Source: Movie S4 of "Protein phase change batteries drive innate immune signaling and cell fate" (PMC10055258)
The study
The authors ask how death fold domains, which can self-assemble, contribute to signal amplification in innate immunity and cell death. Here they use light to control clustering of the PYD domain of AIM2, an inflammasome receptor.

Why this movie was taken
It is the point-mutant (F27G) counterpart of a movie made with wild-type opto-AIM2. The cells are human THP-1 monocytes according to the related figure. They express AIM2 PYD(F27G) fused to the light-responsive Cry2clust and, according to the methods, the far-red protein miRFP670nano. They received 10 s of blue (488 nm) light; exactly when this falls relative to the printed clock is not stated. Left panel: opto-AIM2(F27G), grey. Middle: Sytox Orange, magenta, a dye that stains cells whose plasma membrane has become permeable. Right: bright field. The clock runs from 0.0 to 30.0 min over 61 frames, about 0.5 min apart. Scale bar 10 µm.

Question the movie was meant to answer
How does the distribution of opto-AIM2(F27G) behave over time after a brief light pulse, and do the cells take up Sytox Orange?

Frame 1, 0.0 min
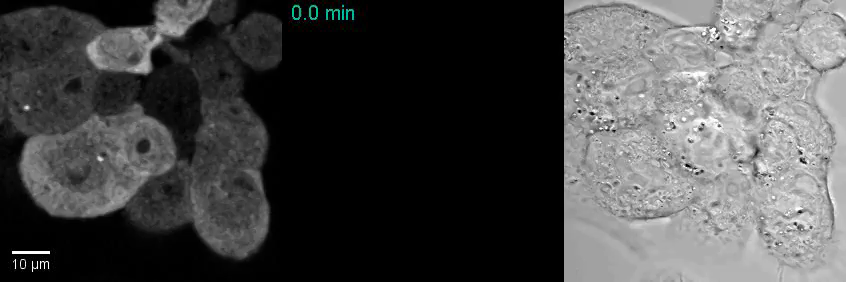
These THP-1 monocytes carry a light-operated version of the first step of the AIM2 inflammasome. Normally, AIM2 binds DNA in the cytosol, which crowds its PYD domains together. The PYDs then assemble into a filament seed that templates ASC polymerisation, leading to caspase-1 activation, gasdermin D pores and pyroptosis. Here Cry2clust replaces DNA: blue light makes it oligomerise, and it lets go over minutes in the dark. A PYD that nucleates its own assembly could outlast the pulse, whereas one that cannot should disperse as Cry2 relaxes. In other work F27G stops the AIM2 PYD from self-aggregating and from nucleating ASC PYD filaments [PMC4646227], so this movie tests whether forced proximity is enough without F27.

At this point opto-AIM2(F27G) is mostly diffuse. In the large lower cell it fills the cytoplasm and enters the nucleus more weakly, at roughly two thirds of the cytoplasmic signal, and dark round spots within nuclei are likely nucleoli that exclude it. Expression varies severalfold between neighbours. Two cells hold a small bright punctum, possibly a pre-existing aggregate or vesicle-trapped protein; because the pulse timing is unknown, early light-induced clustering is not excluded. No cell shows Sytox Orange, so there is no sign of permeabilised membranes, and bright field shows granular cytoplasm within continuous cell outlines, without the ballooning typical of pyroptosis.

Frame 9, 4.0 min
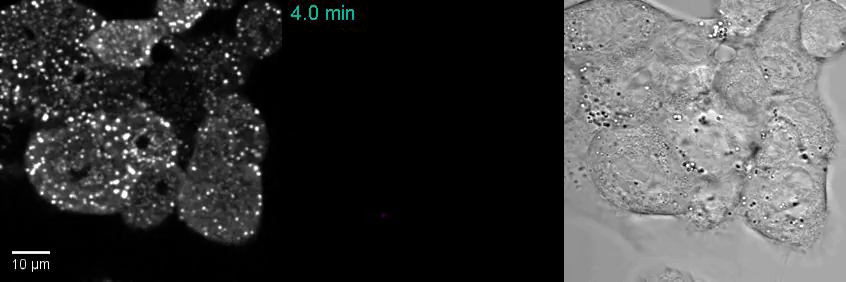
Blue light has pulled opto-AIM2(F27G) out of solution: Cry2clust oligomerises and carries the PYD along, so the pulse probably fell near clock zero and the puncta noted then were likely there beforehand. By 0.5 min most cells hold puncta, including the large left and lower cells, the lower cell's round neighbour, the dim upper right cell and a bright cell at the top. The bright upper cell has only fine puncta over its nucleus and smooth cytoplasm, and the lower right cell is still largely diffuse; both are clustered by 1 to 1.5 min. Expression level alone does not explain that order, since dim cells and one of the brightest cluster early; uneven light dose might.

Clusters are most numerous at about 1 to 1.5 min, then become fewer and larger, probably by collision and fusion or exchange of subunits. Those in the cytoplasm grow bigger than the fine ones over the nuclei, and nucleoli stay clear. By 4 min the lower right cell has begun to regain diffuse signal between its puncta, perhaps the first Cry2 relaxation. Clustering therefore does not need F27; the test is whether it lasts.

Sytox Orange gives only a flickering speck, no stained nucleus, and cells keep their outlines.

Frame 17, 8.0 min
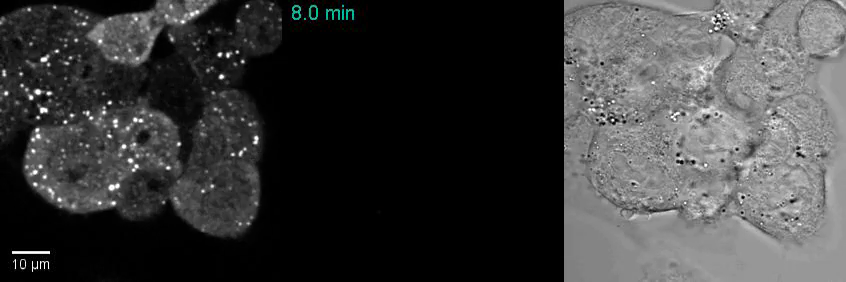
The AIM2(F27G) clusters are now coming apart, as expected if Cry2clust is relaxing in the dark and the mutant PYD cannot hold the assembly together. Across most cells puncta become fewer and the diffuse pool brightens between them, most clearly after about 6 min. Bleaching would not give that rise, and fusion alone would not refill the soluble pool, though a small focus shift may hide some puncta.

The fine clusters over the nuclei fade first, leaving nearly smooth nuclear signal in the large lower cell and its right-hand neighbours. Larger cytoplasmic clusters persist around them, probably because they hold more subunits and, while dense, rebind those that let go. Dissolution also varies by cell: the bright upper cell is almost diffuse, whereas the large left cell and the dim upper right cell keep bright clusters. Whether those are merely slow or stable is still open.

No nucleus takes up Sytox Orange, the earlier speck has faded, and cells show no pyroptotic swelling.

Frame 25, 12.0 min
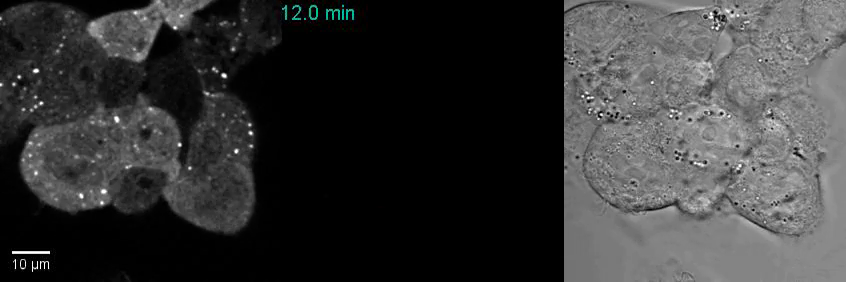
Dissolution now reaches the larger cytoplasmic clusters, so the F27G PYDs brought together by light still show no sign of sustaining their own assembly. In the large lower cell, dozens of bright clusters thin steadily, leaving a few mainly near the cell edge and its neighbours, while the cytoplasm between them stays bright. The large left cell and dim upper right cell, left open earlier as slow or stable, lose most of theirs too, so slow is the better reading. The lower right cell is almost smooth. This decay fits the reversal of Cry2clust in other work: CARD9 CARD clusters built on the same photoreceptor fall to background by about 20 min after a 1 s pulse [PMC9342958]. Survivors are probably the densest clusters, where rebinding delays escape.

In the lower cell the nucleus again stands out as dimmer than the cytoplasm, as it did before clustering. Dissolution therefore seems to restore the original partition of a large fusion that enters the nucleus only partly, rather than to create a new imbalance.

Sytox Orange still marks no nucleus, and cells keep their outlines while shifting slightly against each other, so clustering has not yet led to visible lysis.

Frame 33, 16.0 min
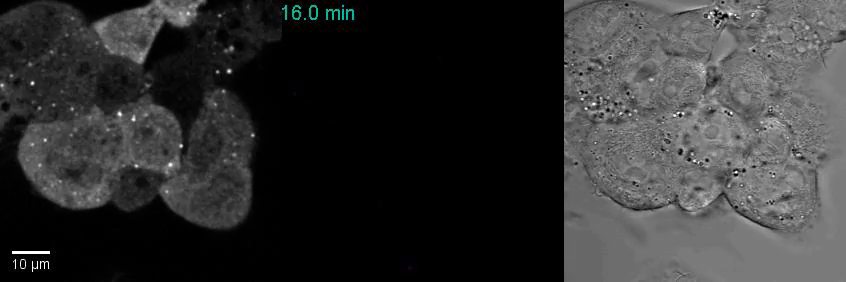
Disassembly of the AIM2(F27G) clusters continues, but more slowly because few remain. The bright survivors at the lower edge of the large lower cell shrink between about 12.5 and 14.5 min, and the large left cell keeps only scattered puncta by 16 min. Individual puncta come and go as they drift through focus, so the steadier evidence is that they become dimmer and fewer across several cells.

Several bright clusters persist around the round cell beside the lower cell, at its borders with its neighbours, and a few remain in the dim upper right cell. These could be especially dense clusters, or aggregates independent of Cry2; they do not visibly recruit the surrounding diffuse AIM2, as a self-templating seed should.

The lower cell's nucleus stays dimmer than its cytoplasm, much as before clustering.

Rounded bodies become prominent in bright field over the dim upper right cell from about 14 min. Round gaps in its diffuse AIM2 signal appear as well, and at least one of them matches a bright-field outline, so some are probably vacuoles inside the cell rather than surface blebs. They may reflect stress, but Sytox Orange marks no nucleus there or elsewhere, so they are not evidence of lysis.

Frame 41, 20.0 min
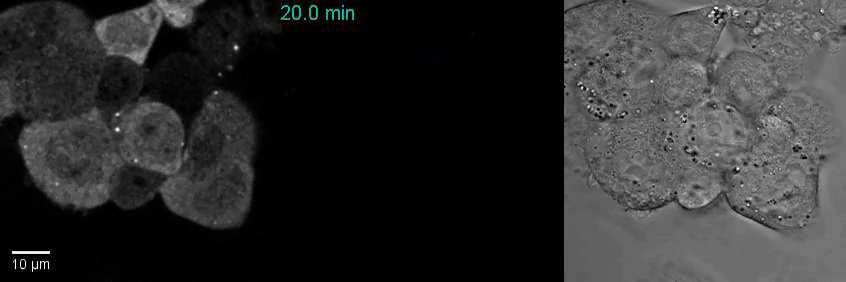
The AIM2(F27G) clusters are close to fully dissolved, so nothing yet suggests that this PYD can hold an assembly together once Cry2clust lets go. The large left cell, slowest of the big cells, still has several bright puncta at 18 to 18.5 min and is almost smooth by 19.5 min. Part of that last step may be focus: dark vesicles or droplets that exclude the protein appear beside its puncta and vanish with them. The large lower cell has likewise lost nearly all its clusters, apart from a few faint ones.

Two bright clusters remain where the lower cell meets its round neighbour, and a few in the dim upper right cell. They do not multiply or deplete the diffuse pool around them, so they look more like remnants than active seeds, though they could be moving through focus.

Thin spikes, then folds or blebs, form at the lower cell's free edge from about 17.5 to 18 min, probably ordinary cortical activity. Sytox Orange gives a faint smudge at 18 to 19 min, just below the bright upper cell where dim neighbours meet. A small AIM2-containing fragment and dense granules lie there, so this may be cell debris. The smudge fades to near background by 20 min and no nucleus stains, so there is still no evidence of lysis in an intact cell.

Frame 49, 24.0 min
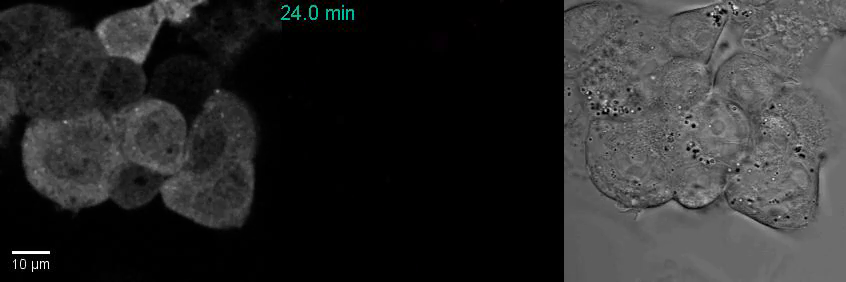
The opto-AIM2(F27G) system has nearly returned to its starting distribution, with diffuse protein filling the cytoplasm and a weaker nuclear signal, and it changes little over these 4 min. The cells are dimmer overall than at the start, probably from bleaching with some focus change. No cell re-forms clusters from its diffuse pool, although the subunits stay abundant. That is what a PYD held together only by Cry2clust should do, and it argues against a lasting seed at the resolution of this movie.

The few remaining puncta, mostly in the round cell and along its borders, change position and brightness from one frame to the next: a bright group appears at 21 min, others flare at 22.5 min, and most are faint by 24 min. They are probably mobile and crossing the focal plane rather than fixed in place. Some could be protein trapped in vesicles. The dim upper right cell's bright punctum is weaker by 23.5 min and no longer evident at 24 min, through dissolution or focus.

A dense dark body moves up into the gap beside the bright upper cell from about 21.5 min, with Sytox Orange barely above background, probably debris coming into view. No nucleus stains, and cell outlines remain continuous without pyroptotic ballooning.

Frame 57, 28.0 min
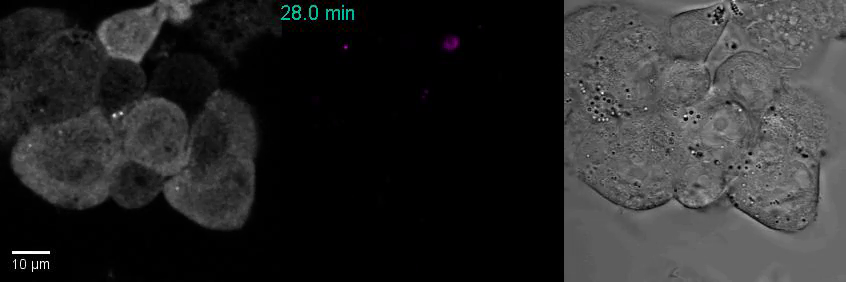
The first sustained Sytox Orange signal now appears, but it does not clearly report lysis of an intact opto-AIM2 cell. One body about 4 to 5 µm across brightens from barely detectable at 24.5 min to clearly stained by 26 to 26.5 min, then persists. It coincides with the dense dark body that had moved into the gap beside the bright upper cell, and is smaller than the visible nuclei. A weak, patchy opto-AIM2 signal appears in and beside it from about 26.5 min, so it may be a fragment of an expressing cell whose membrane has failed, or debris settling into focus; a condensed nucleus in a poorly expressing cell is not excluded. The specks at 28 min are too small to be nuclei.

AIM2(F27G) itself stays dispersed. Some isolated puncta appear and vanish within a frame or two, including two in the large left cell at 25.5 min. Others last for minutes, such as one at the round cell's border until about 27.5 min and one in the lower right cell. A bright pair sits at the lower cell's border at 28 min. None spreads or visibly drains the diffuse pool.

The large lower cell pushes its free edge outward by about 3 µm while its neighbours stay put and keeps its fluorescent protein, both signs of an intact, active cell.

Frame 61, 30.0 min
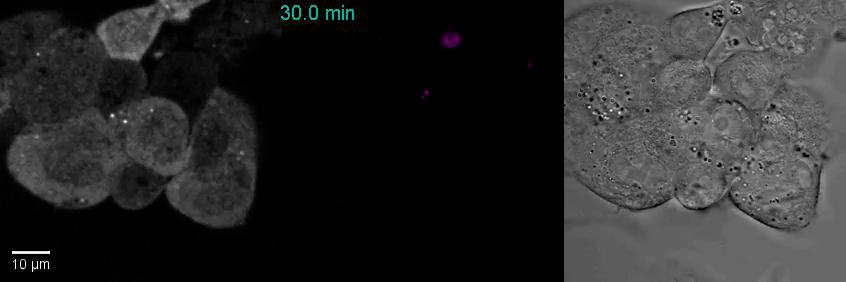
The opto-AIM2(F27G) system ends the movie dispersed: light clustered it within about 1.5 min, most clusters dissolved over roughly 20 min, and no cell has rebuilt them. Cry2clust could therefore bring the mutant PYDs together, but they did not visibly hold or propagate an assembly once it relaxed. In the paper's wild-type movie, Sytox Orange instead enters the first cell by about 6.5 min and fills several nuclei by 12 min. F27 therefore matters for turning a brief clustering into death, probably by letting the PYDs seed ASC, which is not imaged here.

Two bright puncta at the lower cell's border with its round neighbour persist throughout these 2 min, drifting slightly apart, and a weaker one reappears in the dim upper right cell. The pair lies beside dark granules rather than consistently on them, so vesicle-trapped protein is possible, as is a stable aggregate; neither depletes the surrounding pool.

The dim upper right cell stays crowded with round bodies, probably vacuoles. This may be stress, but its nucleus takes up no Sytox Orange. The stained body in the gap does not grow, and only small specks accompany it, one of them brightening where cells meet below. The intact AIM2-expressing cells show no lysis, although inflammasome signalling short of lysis was not measured.

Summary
Cry2clust stands in for the DNA that normally crowds AIM2 PYDs together: blue light makes it oligomerise, and it relaxes in the dark. A self-nucleating PYD could outlast that relaxation. At 0.0 min AIM2(F27G) was mostly diffuse, weaker in the lower cell's nucleus, with two cells already holding a punctum. Puncta filled most cells by 0.5 min and reached the slower ones by 1 to 1.5 min, then became fewer and larger, probably by fusion or subunit exchange. From about 4 to 6 min they dissolved while the diffuse pool recovered, and bright puncta had roughly halved by 8 min. Fine clusters over nuclei went first, and larger cytoplasmic ones thinned through 12 to 16 min. By 20 min most cells were nearly smooth, and to 30 min none rebuilt its clusters. A few late puncta, some lasting minutes, neither spread nor visibly drained the surrounding protein. The cells stayed intact, and the large lower cell advanced its free edge late on. Sytox Orange steadily stained one small body from about 24.5 min, in a gap between cells, and later a few specks.

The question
For distribution, the movie answers clearly: light clustered AIM2(F27G) rapidly but reversibly, as the 0.5 to 1.5 min, 8, 16 and 24 min frames show. Opto-APAF1, which the authors call non-supersaturable, dissolves over a similar time in their Movie S1, so this pace may largely be that of Cry2clust. The few puncta at 30 min are exceptions, possibly vesicle-trapped protein or stable aggregates. Exact decay times remain uncertain because the pulse time is not stated and focus shifts.

For Sytox Orange, no intact AIM2-expressing cell took it up by 30 min. The late stained body carries weak AIM2 signal in and beside it, so it is probably a fragment of an expressing cell or debris. In the wild-type movie (S3), dye enters the first cell by about 6.5 min and several nuclei stain by 12 min, so the mutant cells' survival is a real contrast, though from one field each. That movie is a weaker test of cluster stability: its puncta also fall in number, and lysis may release the soluble protein. Later death would be missed here.

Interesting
Dissolution alone need not mean a failed signal. In other work CARD9 CARD-Cry2clust clusters also dissolve within about 20 min, yet BCL10 that they had nucleated keeps polymerising [PMC9342958]. The F27G defect may therefore lie in seeding ASC, as biochemical work suggests [PMC4646227], rather than only in cluster lifetime. I am fairly sure the movie cannot separate these. Imaging ASC beside opto-AIM2 would.

Cluster lifetime does not simply rise with expression. The bright upper cell was almost diffuse by 8 min, while the dim upper right cell kept clusters beyond 16 min. Cells may differ in light dose, Cry2 reversion or endogenous binding partners. I am moderately sure of the difference, not the cause. Per-cell decay fits with uniform illumination, alongside Cry2clust without a PYD, would test it.

Clusters over nuclei were finer and dissolved earlier than cytoplasmic ones. The lower cell's nucleus was already dimmer before clustering, so a lower subunit concentration there may be enough, or chromatin may limit cluster growth. I am fairly sure of the pattern, less of the mechanism. Z-stacks with a nuclear marker and a nuclear-targeted version would test both.

The dim upper right cell became crowded with round bodies, some probably vacuoles that exclude AIM2, without taking up Sytox Orange. This could be stress or light damage unrelated to inflammasome signalling. I am unsure. Unilluminated and caspase-1-inhibited cells would separate these.

